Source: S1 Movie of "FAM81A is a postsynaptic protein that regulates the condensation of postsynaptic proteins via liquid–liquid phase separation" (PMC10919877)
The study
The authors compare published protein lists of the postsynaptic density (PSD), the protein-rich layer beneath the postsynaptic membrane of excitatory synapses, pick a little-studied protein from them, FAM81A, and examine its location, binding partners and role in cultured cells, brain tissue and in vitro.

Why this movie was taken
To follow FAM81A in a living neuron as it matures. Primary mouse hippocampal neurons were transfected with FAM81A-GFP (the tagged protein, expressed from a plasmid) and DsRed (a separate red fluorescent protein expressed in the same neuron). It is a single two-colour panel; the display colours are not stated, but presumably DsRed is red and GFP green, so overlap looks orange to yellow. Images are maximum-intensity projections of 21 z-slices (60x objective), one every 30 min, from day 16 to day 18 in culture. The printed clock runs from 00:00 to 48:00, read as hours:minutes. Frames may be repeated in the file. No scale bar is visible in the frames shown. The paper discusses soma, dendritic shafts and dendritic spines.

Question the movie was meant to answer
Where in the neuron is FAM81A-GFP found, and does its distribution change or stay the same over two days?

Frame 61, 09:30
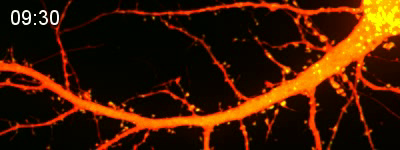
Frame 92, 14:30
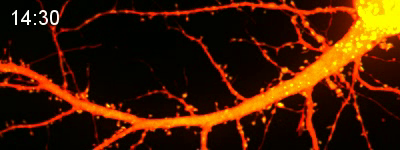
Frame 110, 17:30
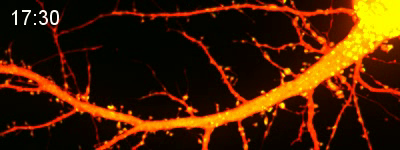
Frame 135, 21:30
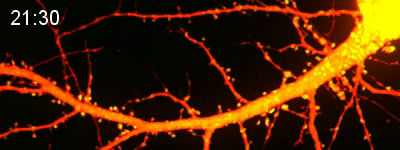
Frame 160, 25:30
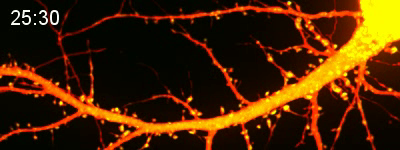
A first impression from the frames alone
FAM81A-GFP build-up and puncta seem to stop at the mouth of a side branch. Seen: from about 09:30 the main shaft gains diffuse GFP and puncta, some of them right at the branch mouth. The attached descending branch stays much more DsRed-like to 48:00, with few bright puncta, and the transition at its base is abrupt. Spine-like heads on that branch are nevertheless GFP-rich, so the protein does reach it. Inference: large FAM81A assemblies may be too big, too tethered or wrongly routed to enter thin branches, while soluble protein enters and is captured by heads. Main caution: DsRed is close to its display maximum in the thick shaft and projected thickness differs, so hue alone exaggerates the step. The absence of crowded puncta depends less on this. The notes describe spread along the main shaft but not this branch boundary.

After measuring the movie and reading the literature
Protein step at branch follows branch thickness
In the one neuron filmed, a side branch stays redder and smoother than the main dendrite, but that step is there from the first images and the protein then rises about two-fold on both sides of it, so nothing shows a build-up halted at the branch entrance, although too few bright spots are expected in so small a branch to settle whether the largest clumps are kept out.

Does FAM81A-GFP, building up in the main dendrite, stop at the mouth of a side branch? Tests that would decide it cannot be run: the files hold one neuron, as compressed 8-bit projections, with no GFP-only control. The test of bright spots, which the files allow, came out ambiguous.

The contrast itself is real. To 48:00 the branch is redder and smoother than the shaft, with bright heads on it. Yet it does not develop. In the first hours the branch has about a third of the shaft's green (39 against 121) and at the end 80 against 219. With matched windows green rises 1.97-fold in the branch and 1.80-fold in the shaft, a ratio of 1.09 (1.00-1.18). Of six branches, four rise at least as much as their parent by 46 h and two a little less (0.97 and 0.92). A hidden display offset of 20-40 levels would bring this branch to 0.98-0.93, so the claim is 'about equal' and no more. Equal fold-increase was half of the first reader's own refutation.

Calibre is the likely reason for the step. The branch is 5-6 pixels wide, the shaft about 18, and green follows width over 14 segments (r about 0.9), less tightly among branches alone (0.48-0.79). DsRed is clipped in the shaft, so hue exaggerates the step. That thin processes are dimmer through partial optical filling is inference. The pixels at the mouth do rise more, about three-fold, but a neighbouring spine head and edge movement share that spot, and I could not separate them.

For bright spots, short-lived ones above 35 levels number 5 in the branch against about 7 expected by volume, but above 50 levels 1 against 3.8. Counting all spots, there are 4 against 28 above 35 levels and 0 against 11.5 above 50. Those last expectations are inflated by shaft texture, by spines projected onto the shaft and by counting only the branch axis, but I cannot remove the shortage entirely. Pooled thin branches are not short of transient spots, though flickering spines may contribute. Bright synthetic spots are found about equally in both places.

The other movies show HEK cells. The paper reports mobile shaft condensates, its Fig 4G lying at this branch base, and GFP rising together with DsRed in spines; I saw no branch comparison. The nearest other paper opened, on STAU2, concerns distal delivery of oversized granules.

Conclusion: seen, a pre-existing step and similar fold rise; untested, its physical cause. A gate for diffuse protein is not supported; one for the largest assemblies is unproven, about 12%.

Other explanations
1. Exclusion of only the largest assemblies at the mouth (about 12%). For: all bright spots >50 levels 0 seen against 5.8 and 5.7, >35 levels 1 vs 13.0 and 3 vs 15.0; transient >50 is 1 seen against 3.8 expected over three epochs; mouth pixels rise most. Against: shaft texture and spines projected onto the broad shaft inflate expectation; only the branch axis was counted; the transient >35 count is 5 seen against 7.1 expected in total; pooled thin branches are not short of transient spots (24 vs 14.3 at >50, though 0 vs 5.1 at 7-15 h), but transient spots there can be flickering spines.
2. A soma-to-distal gradient of puncta that needs no branch step (about 40% that it contributes; not exclusive). For: at 7-15 h transient spots >35 per 100 um3 per frame fall along the unbranched shaft path 0.91, 0.34, 0, 0. Against: 0.64, 0.52, 0.76, 0.60 at 15-31 h.
3. Slower entry of soluble protein into this branch (about 5%). Against: fold ratio 1.09 (1.00-1.18). For: 0.93-0.98 if a hidden offset of 20-40 levels exists.
4. General rise in expression (likely, not exclusive): Fig 4D shows DsRed rising with GFP in two spines.

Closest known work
PMC10919877 (source, opened): the same neuron and shaft puncta; lacks a branch comparison. PMC13335923 (opened, passages) is the nearest other paper: overexpressed STAU2 forms oversized, poorly mobile granules that are delivered less to distal dendrites. Same: condensate size limits dendritic delivery. Differs: motor-borne RNA granules and distance, not a branch mouth. PMC10726623 (opened, passages): FUS-16R condensates move in CA1 dendrites and reach spine-like structures; no branch barrier in the passages read. PMC4262254 (only the abstract opening seen): septin barrier at spine necks. Left as new: nothing established; only the untested possibility that the largest FAM81A assemblies are kept out.

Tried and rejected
Difference-of-Gaussians spot count: it counted the branch ridge. Local-median count with branch edges included: it counted spines; replaced by axis-only and transient counts. Whole-frame fold map: dominated by edge movement. Spot persistence: at the mouth 0.14 of spots at 7-15 h have a match 30 min later, in keeping with the paper; later 0.24-0.40 is affected by crowding. Hue or GFP/DsRed ratio: shaft DsRed clipped. In the first width fit two branch segments shared one printed label; a check gives all 14 separately. First script failed on an import.

